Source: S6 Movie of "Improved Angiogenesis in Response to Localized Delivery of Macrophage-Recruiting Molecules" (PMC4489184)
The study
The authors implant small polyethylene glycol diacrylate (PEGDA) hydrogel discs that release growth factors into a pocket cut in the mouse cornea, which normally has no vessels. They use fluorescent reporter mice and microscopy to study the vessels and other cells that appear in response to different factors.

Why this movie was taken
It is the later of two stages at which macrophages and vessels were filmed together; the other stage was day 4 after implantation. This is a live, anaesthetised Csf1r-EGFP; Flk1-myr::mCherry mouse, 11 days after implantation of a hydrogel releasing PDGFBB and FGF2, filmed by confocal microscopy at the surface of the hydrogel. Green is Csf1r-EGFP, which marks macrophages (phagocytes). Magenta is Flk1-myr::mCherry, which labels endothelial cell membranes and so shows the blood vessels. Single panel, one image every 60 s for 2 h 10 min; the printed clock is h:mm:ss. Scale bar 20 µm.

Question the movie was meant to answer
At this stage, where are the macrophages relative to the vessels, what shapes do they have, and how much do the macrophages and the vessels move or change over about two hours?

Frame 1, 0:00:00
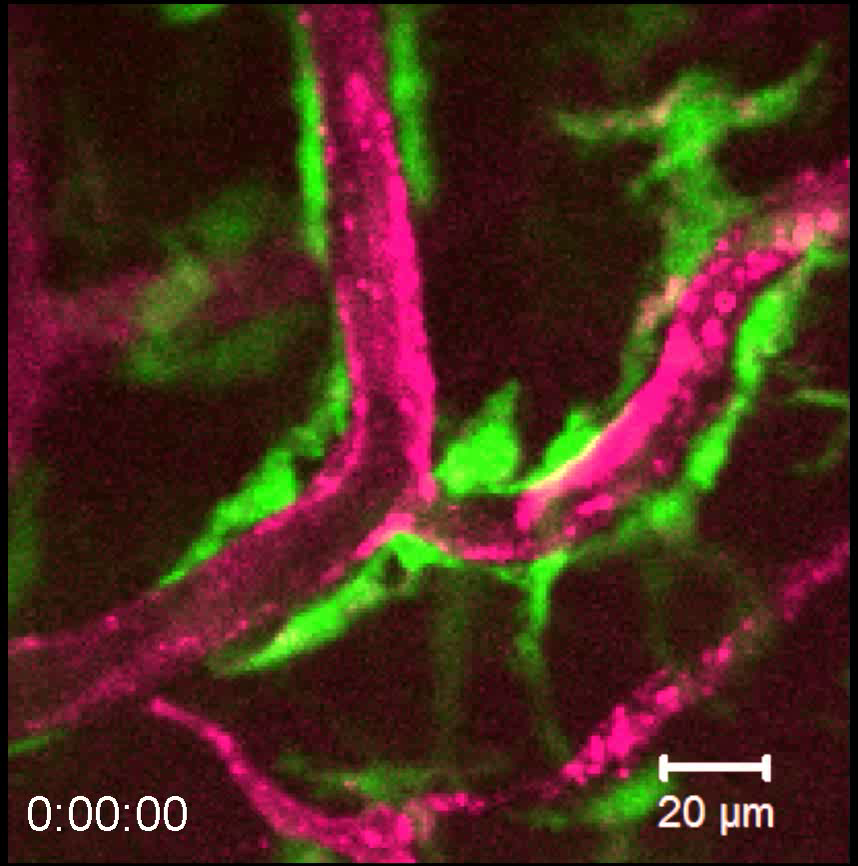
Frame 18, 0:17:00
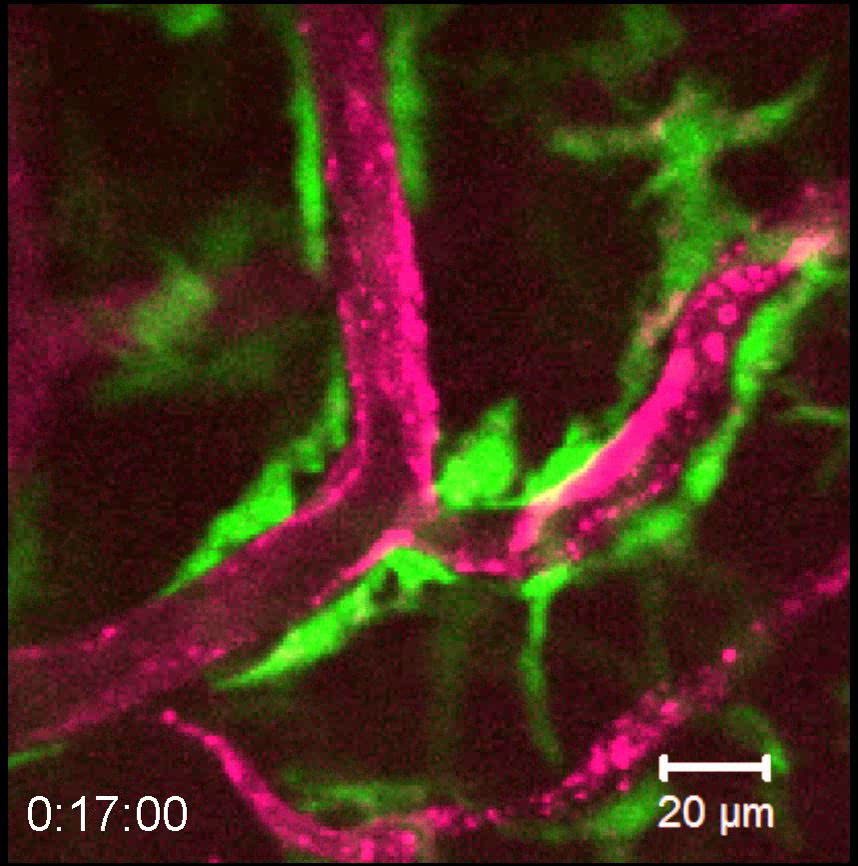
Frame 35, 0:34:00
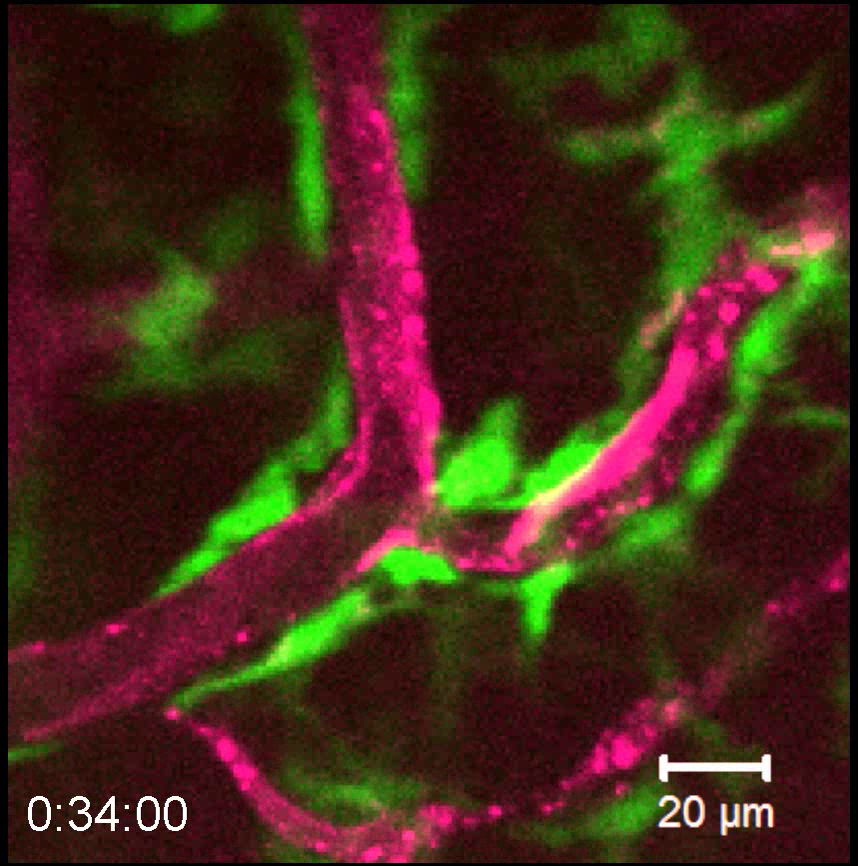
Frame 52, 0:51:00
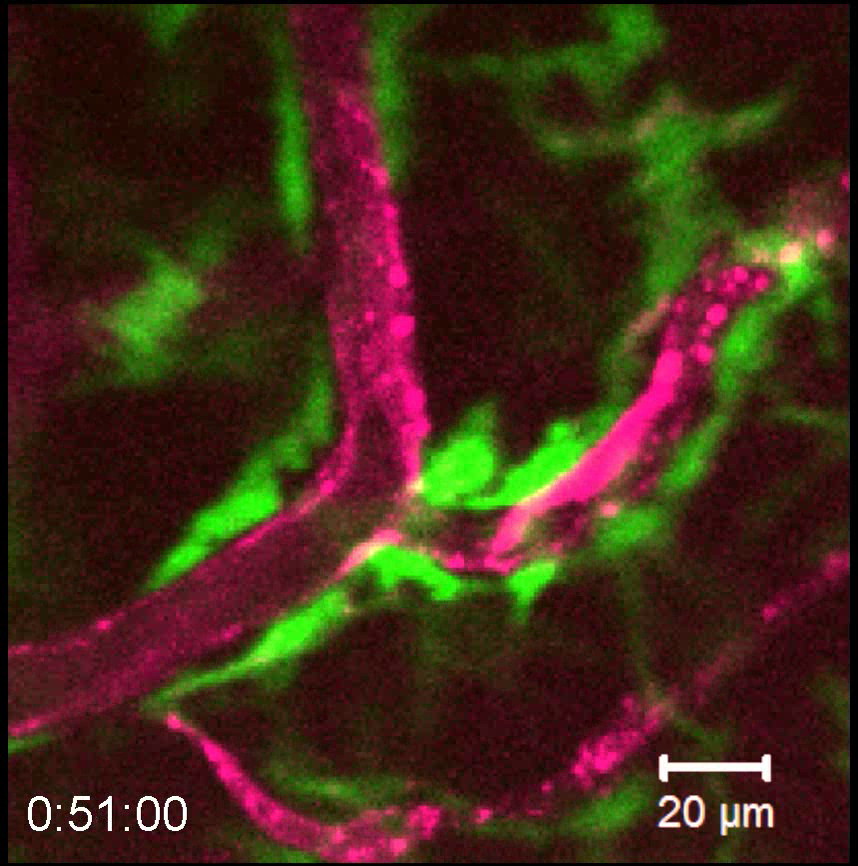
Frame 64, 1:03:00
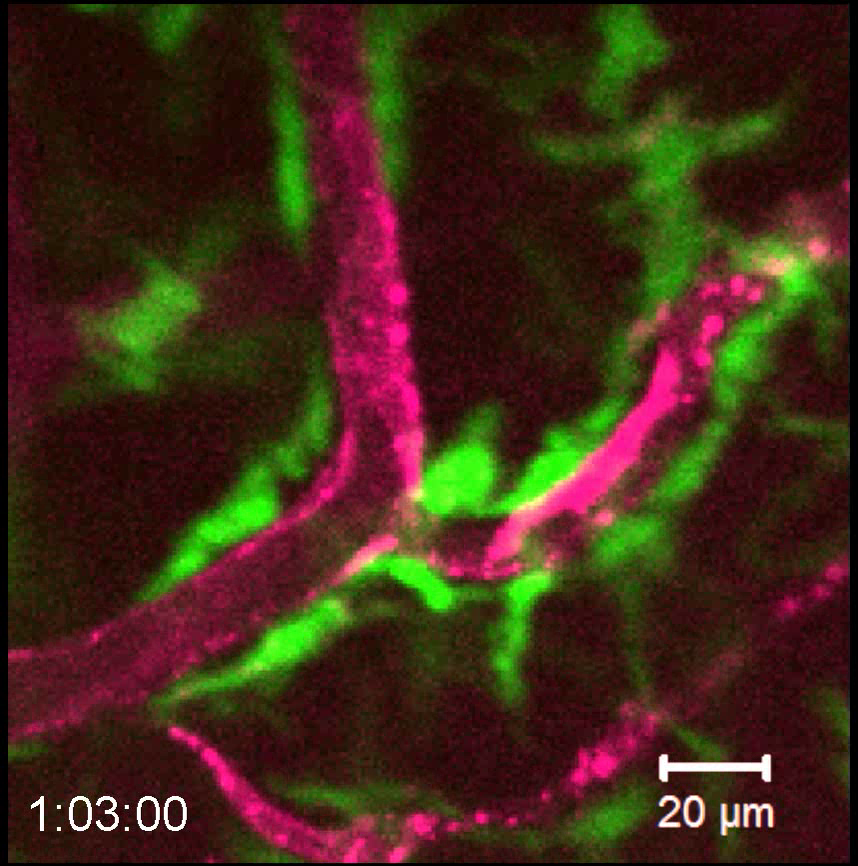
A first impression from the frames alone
A bright endothelial tongue crosses the branch mouth, and the dark lumen pocket beside it seems to shrink. The bright Flk1-mCherry patch does not simply follow one wall: its end slants across the branch. Early on it ends bluntly with a visible separation from the opposite wall. In later close-ups (about 1:03 to 1:38) it appears to meet that wall, and the dark pocket between it and the junction looks smaller at 2:10 than at 0:00. The notes report unchanged calibre and do not discuss this. Inference: it could be an endothelial fold, an overlapping cell edge, a transluminal pillar (intussusceptive splitting is known in growing vascular beds), or early narrowing of the branch entrance. A slow focal shift through a curved wall could mimic all of these.

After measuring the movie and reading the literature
A bright vessel-wall patch shifts across a branch
In one live mouse cornea, the tapered end of one bright patch in a vessel wall appeared to advance about 4 µm in 35 to 40 minutes until it touched the opposite edge; whether the wall cells moved or the microscope's focus slowly changed is not settled, and nothing shows the vessel splitting or closing.

The tests that would settle the cause (a z-stack, a flow tracer, a junction or nuclear label) cannot be run on this single-plane movie. What follows concerns one tongue, in one branch, in one movie.

At the mouth of the narrower branch, one stretch of endothelium is much brighter than its neighbours. It runs about 50 µm along the crook-side wall and tapers obliquely towards the opposite wall. The first reader suggested that this tongue grows across the mouth while the lumen pocket shrinks: a fold, an overlapping edge, a pillar or early narrowing.

The apparent advance is there. After registration the gap falls from about 3.7 µm in the first ten minutes to 2.8 µm by half an hour and closes by about frame 40, with the exact time depending on threshold. Unregistered close-ups agree. This precedes the 1:03 originally given. The tip thins again at the end.

The shrinking pocket fails as a trend: its area falls, recovers and falls again. The last drop coincides with macrophage signal entering its outline, though the decline starts somewhat earlier. The outer wall moves only about half a micrometre.

Is it movement or focus? Evidence points both ways. Against movement, other vessels and macrophages dim in step with closure, and a second bright wall end beside the junction recedes about 3 µm over the same minutes. For movement, minute-scale fluctuations shared by the other vessels, and followed by that second wall end, are not followed by the tip; had it tracked those proxies at the slow-trend slope, the test would have shown rho of -0.57 to -0.85 rather than about zero. The tip also changes late while proxies are flat. I favour a small endothelial rearrangement, about 50%, over slow focus or tilt drift, about 41%. That a single cell migrated is inferred.

A pillar is unlikely: this is the end of a long wall patch, wider than measured pillars, with no depth or flow information. The nearest study, in wounded mouse cornea, reports endothelial cells migrating in perfused vessels and no splitting event; zebrafish work shows endothelial cells moving over each other. Only this single close-up view would be new.

The source paper does not mention it. Fig 6b prints frames of this movie unmarked and the text calls the vessels established and less dynamic. This is a minor finding: ordinary wall rearrangement or a focus effect.

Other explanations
Slow focus or tilt drift through an unevenly bright tube wall, about 41%. For: vertical-lumen haze 84 to 69, upper-right vessel 78 to 57, right macrophage 152 to 99 in step with closing; the second wall end recedes simultaneously; S5 shows comparable lumen changes. Against: no fast coupling of the tip, with injected coupling that the test would have detected; little change at the 64/65 reposition (tip box 110 to 103), although the proxies barely change there either, so that is weak evidence; late tip changes with flat proxies.

Macrophage signal covering the pocket, for the late pocket loss only, about 70%. For: green entry at frames 121-131. Against: area already falls from about frame 100. It does not explain the tip advance.

Transluminal pillar or fold, about 4%. For: a band seems to span the branch. Against: it is the tapered end of a long wall patch, several µm wide rather than the 1.7 ± 0.7 µm cylinder measured in zebrafish; contact weakens again; no z or flow data.

Early narrowing or closure, about 5%. For: smaller late pocket. Against: outer wall moves about 0.5 µm, pocket trend not monotonic.

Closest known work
Nearest: PMC6045577 (opened in passages), intravital imaging of wounded mouse cornea. Same: endothelial cells of lumenized, perfused corneal vessels were tracked; 67.3% static, 13.7% clearly migratory, 19.0% unclear, partly from overlapping neighbours; the authors could not identify a single splitting event in their model. Differs: suture model, tracked cell bodies, known flow. What is left as new here: only a minute-scale view of one patch edge at one branch mouth beside macrophages, n = 1, cause untested.

PMC6119192 (opened in passages): zebrafish junction-based lamellipodia by which endothelial cells move over each other, median oscillation 6 min, movement also in perfused vessels. Differs: junction label, faster oscillation.

PMC10706262 (opened in passages): zebrafish transluminal pillars, 1.7 ± 0.7 µm, from sprouting, lumen expansion and folds. Differs: 3D evidence, absent here.

Abstracts only: PMC6208885 (PDGF-BB and splitting angiogenesis in muscle); PMC4401640 and PMC4401649 (rearrangement in pruning).

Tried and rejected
Whole-frame registration was replaced by junction-region registration (a check failed on a software argument; redone). A bridge-minimum score was too noisy and the kymograph along the patch saturated. The red channel is clipped in the patch, so blue was used. Three thresholds were compared; contact time and area loss depend on them. The automatic front readout became undefined after contact. Pocket height was unreliable. My earlier idea that closing was unaccompanied by change elsewhere at the junction was rejected: a second wall end shifted too. Persistence across the 64/65 reposition was downgraded, because the proxies hardly change there.

